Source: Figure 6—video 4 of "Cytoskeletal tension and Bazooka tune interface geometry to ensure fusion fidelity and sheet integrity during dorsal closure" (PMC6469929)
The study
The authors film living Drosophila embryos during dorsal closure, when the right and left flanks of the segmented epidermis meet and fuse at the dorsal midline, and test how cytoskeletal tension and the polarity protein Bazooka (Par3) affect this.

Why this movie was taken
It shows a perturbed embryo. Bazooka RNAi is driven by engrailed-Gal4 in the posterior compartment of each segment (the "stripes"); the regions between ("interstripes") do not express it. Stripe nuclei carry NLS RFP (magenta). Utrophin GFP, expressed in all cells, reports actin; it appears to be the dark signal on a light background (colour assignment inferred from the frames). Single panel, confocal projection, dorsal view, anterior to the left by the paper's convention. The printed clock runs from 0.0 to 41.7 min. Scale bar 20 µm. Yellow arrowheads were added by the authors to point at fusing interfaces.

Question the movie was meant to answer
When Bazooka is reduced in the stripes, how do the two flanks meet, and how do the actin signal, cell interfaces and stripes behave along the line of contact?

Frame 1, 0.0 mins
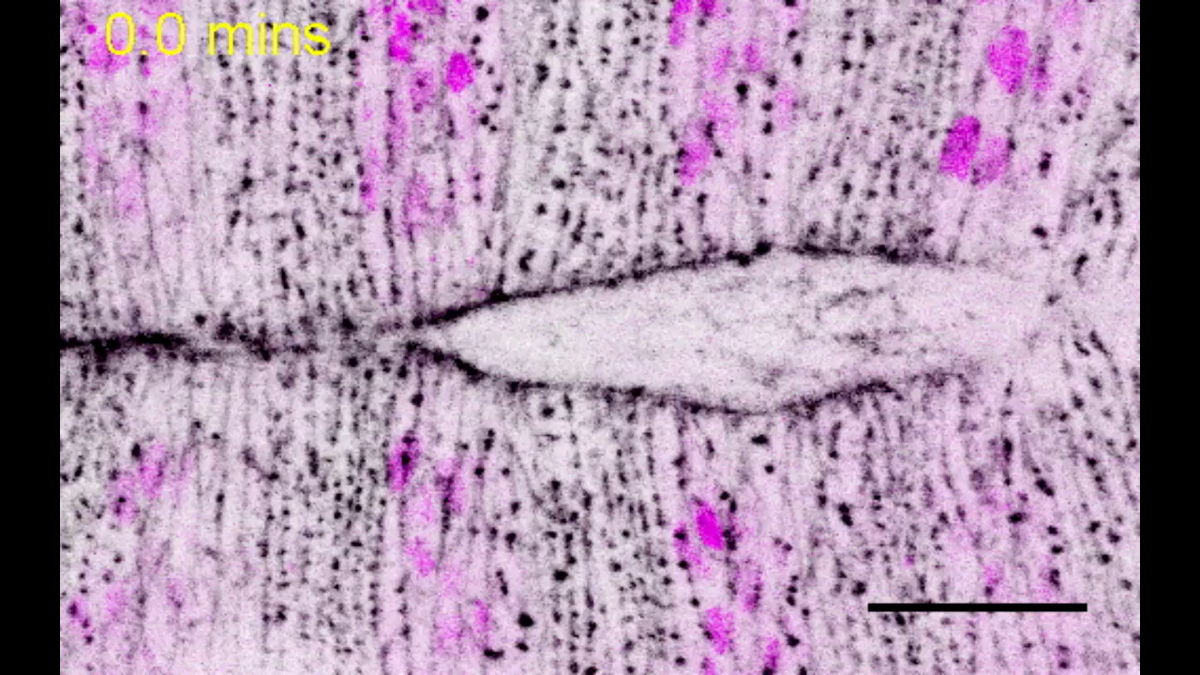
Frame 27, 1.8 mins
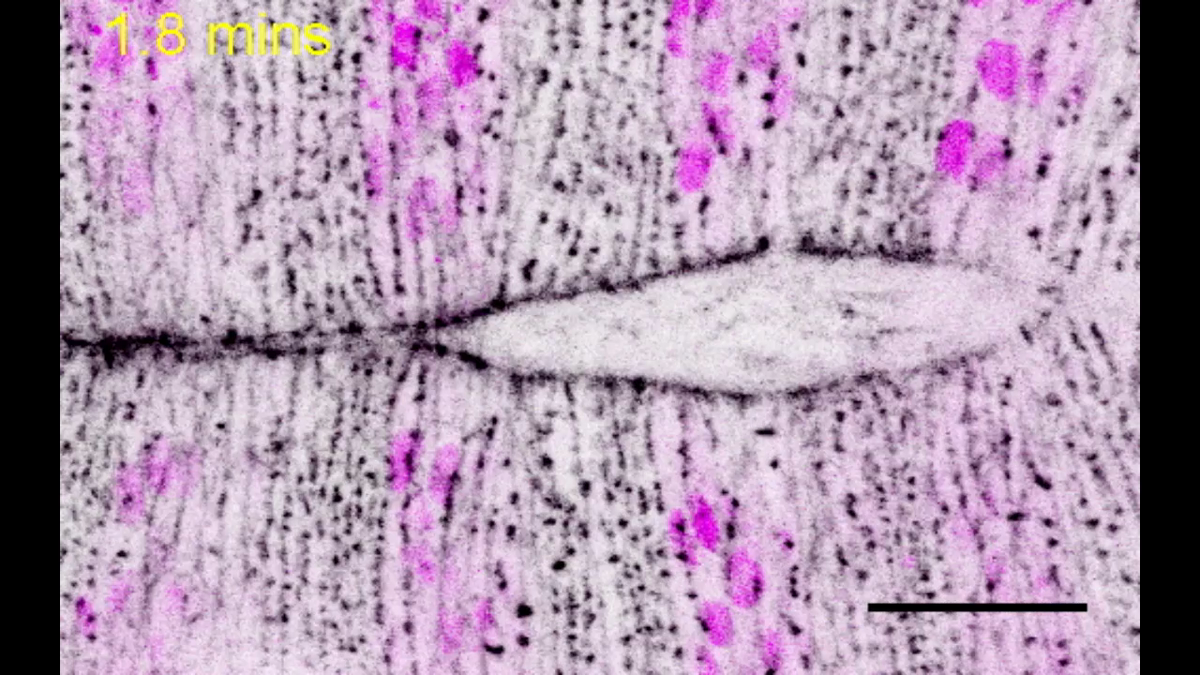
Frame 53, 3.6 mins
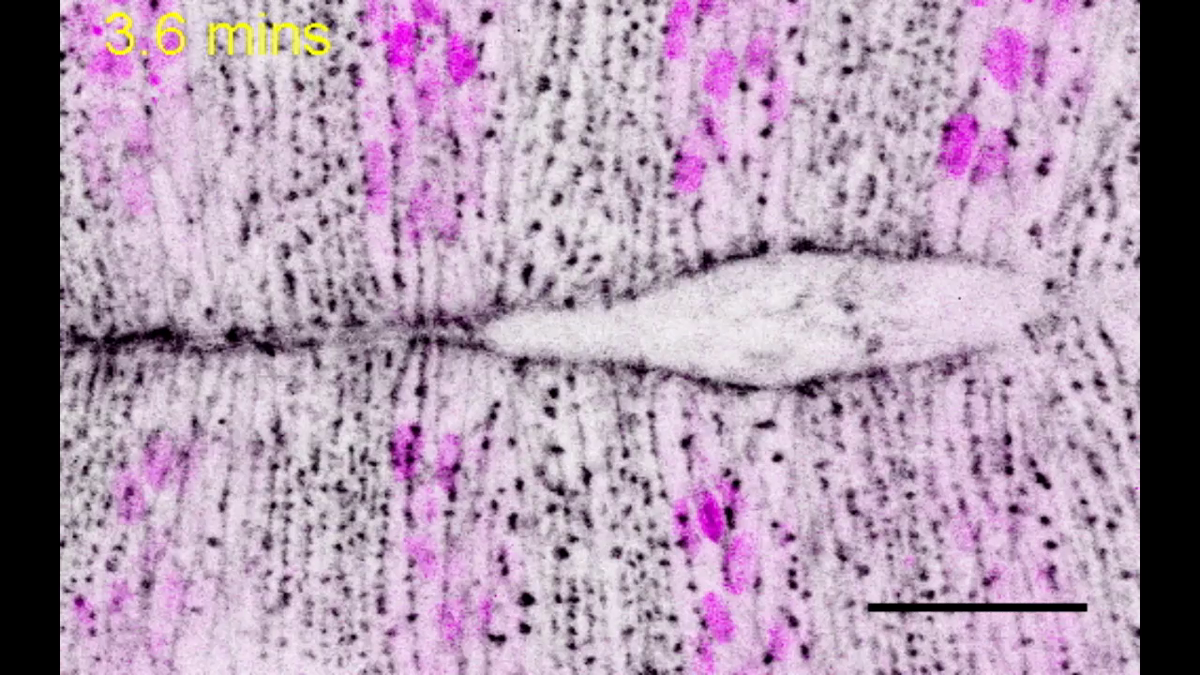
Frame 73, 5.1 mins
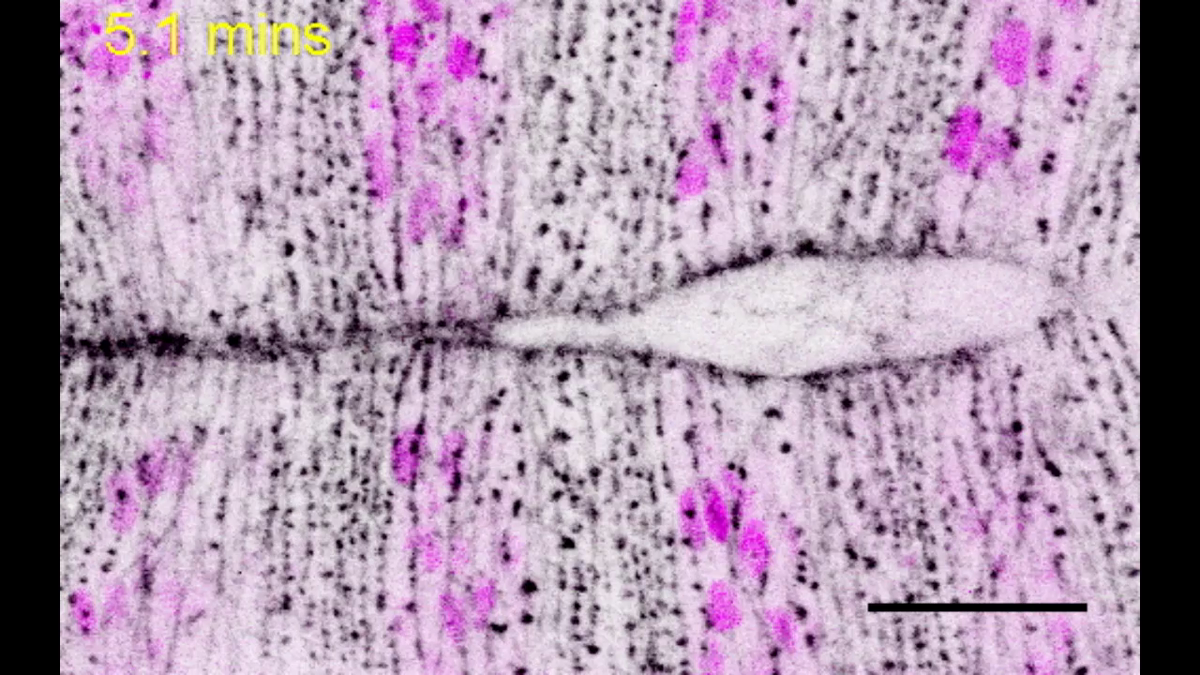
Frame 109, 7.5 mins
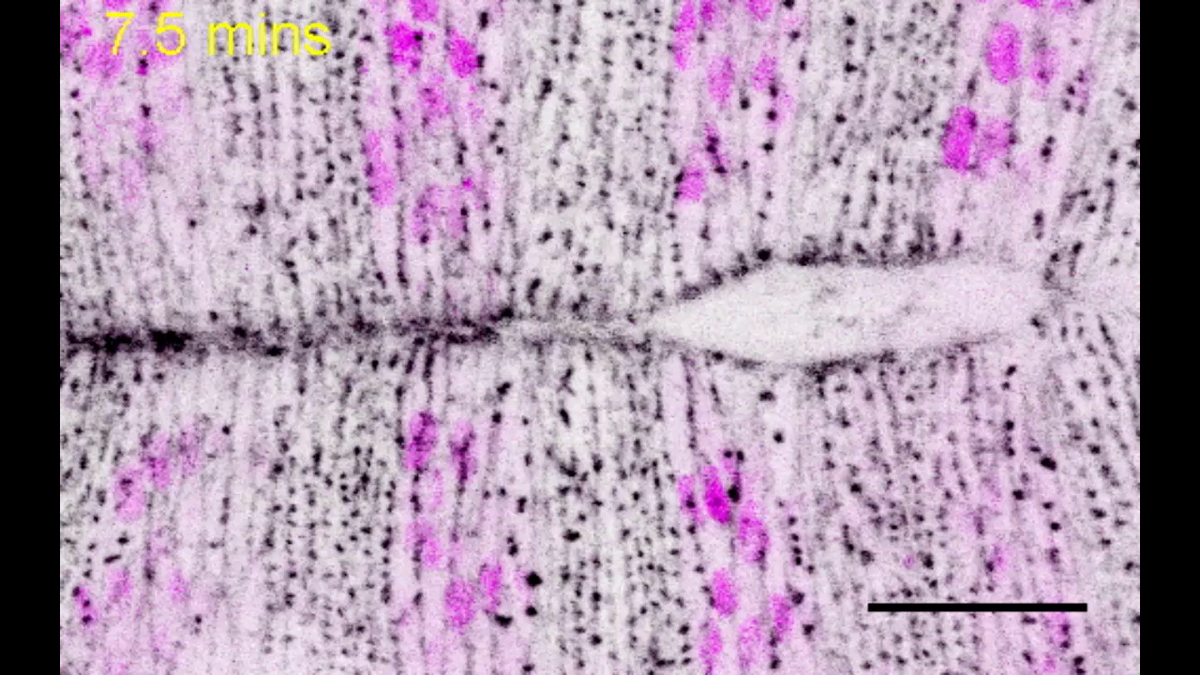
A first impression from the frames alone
The site of a transient break in the actin cable later carries the dense actin cluster. Seen: the Utrophin-marked band on one flank has a thin spot at 0.0 min. It opens to a gap of about 2 µm between two dense beads by 1.8 min, then is bridged from about 4.5 min. From about 16-18 min a dense actin cluster grows on the same flank at about the same stripe border. Allowing for the small posterior drift of the stripe nuclei, the two sites coincide within a few micrometres. The earlier notes treat them as unrelated. Established: the rear edge of an engrailed stripe is the segment boundary, where 'mixer cells' have been described crossing compartments and inserting into the leading edge during dorsal closure. Inference: the gap may be where a cell enters or rearranges within the cable, and the later cluster may mark that cell or a repaired cable joint. Little retraction of the gap ends would also suggest that the cable is mechanically divided there.

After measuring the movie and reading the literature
Weak actin spot becomes dense at segment border
In one closing fly embryo, an actin-poor stretch of tissue edge about 2 µm long lies between two actin-rich spots at a segment border, and those spots later fade, crowd together and darken into most of a dense cluster; looser pale-then-dense pairs appear at some other borders, including in one embryo without the gene knockdown.

Three tests this claim needs could not be run: cell outlines, cable cuts at this site, and more embryos. Bead tracking at other borders and a permutation test of node positions were not done. Cause and mechanism are therefore untested.

During dorsal closure each flank carries an actin cable along its leading edge. The first reader saw a break in the upper cable behind the third Bazooka-depleted stripe and, later, a dense actin cluster in the same place.

Both are real. Utrophin at the break falls to 62 against an edge median of 181 at 1.8 min and is the weakest point of the edge in 14 of 15 samples to 8.4 min, but in none of 6 from 9 to 12 min. The clear interval is about 2.3 µm. It only partly fills at 4-7 min, then thins again. The opposite edge has a shallower dip near the same level, its lowest point in 11 of 21 samples.

The two sites coincide. The beads beside the break, followed at this one border, come closer (about 4 to 2-2.8 µm), fade near 12-14 min and darken again to make most of the 16-20 min cluster, with a third bead behind. Identity is weakest during the fade. The frame-300 splice comes later.

Is it due to losing Bazooka? Probably not, on thin evidence. A pale patch with a dense node on its rear side is visible at 4 of 6 borders, two of them in one control embryo. Against this, a sharp gap before contact was seen at only 1 of 4 viewable borders: main stripe 2 and control stripe 2 have broad pale edges, control stripe 3 none. Similar nodes occur elsewhere along the seam, and the nodes lie 2-8 µm behind the rear-most nuclei, so their tie to the exact border is approximate.

What the weak segment is stays open. Mixer and intercalating cells are known to enter the edge at this border, and the source paper marks insertions there. But the beads do not separate and no new interface appears. An earlier insertion, or an edge tipped out of the projection at the corner of the opening, cannot be excluded.

The parts of the source paper opened describe neither break nor cluster; Figs 1-5 and several supplements were not opened. The nearest known work is Gettings 2010 (PMC2882433), same border and cell insertion; what is left as new is the weak-then-dense actin sequence, followed once. I rate it a modest new case of known segment-border specialisation.

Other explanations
1. A new cell enters the cable during the 0-4.5 min gap. Right border; weak pink label. Against: beads stay 41-49 px apart to about 10 min and no new interface appears. Entry before filming is not excluded. 0.15.
2. Edge leaves the imaged depth (groove or eye corner). For: gap at the vertex of the upper edge, lower dip near the lower vertex. Against: beads and D/V lines 2-3 µm away stay sharp. No z-stack, so not testable. 0.25, can coexist with the main reading.
3. Coincidence of site. Against: same beads followed (n=1). For: similar nodes elsewhere on the seam and identity weak at 12-14 min. 0.2.
4. Baz-RNAi-specific break. Against: the looser pairing in 1 control embryo. For: the sharp gap has been seen only in the RNAi embryo (1 border). 0.2.
5. Cable mechanically divided: steady bead spacing is compatible, but no cut at this site exists; not testable.

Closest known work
Nearest: PMC2882433 (opened; Gettings 2010). Same place: segment boundary at the leading edge; Ena-rich mixer cells cross and intercalating cells insert there, described as a relaxation compartment. Left as new: a low-Utrophin interval whose flanking beads later form a dense cluster; not found in the passages read.
PMC6469929 (source, opened): same movie and border cell insertion; no gap or node in passages read.
PMC5344535 (opened): leading-edge genes patterned within segments, some peaking at the segment boundary; no actin gap in passages read.
PMC7665897 (opened): Ena-positive grooves aligned across the seam after closure; step mutants have reduced cable F-actin; no such sequence in passages read.

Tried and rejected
Gap as noise: rejected (14 of 15 samples to 8.4 min). Strictly transient and one-sided: rejected, though the opposite dip is weaker (11 of 21). Cluster as product of the frame-300 splice: rejected, it forms before. Automatic D/V-row track failed. Control stripe 3 not counted as a repeat: no clear pair, and seam tracing catches author arrowheads. Myosin and Utrophin-only controls lack a stripe marker. Actin GFP movies label actin only inside stripes, so cannot show a gap beyond them. Not run: bead tracking at other borders, permutation test of node positions, counts in further embryos.

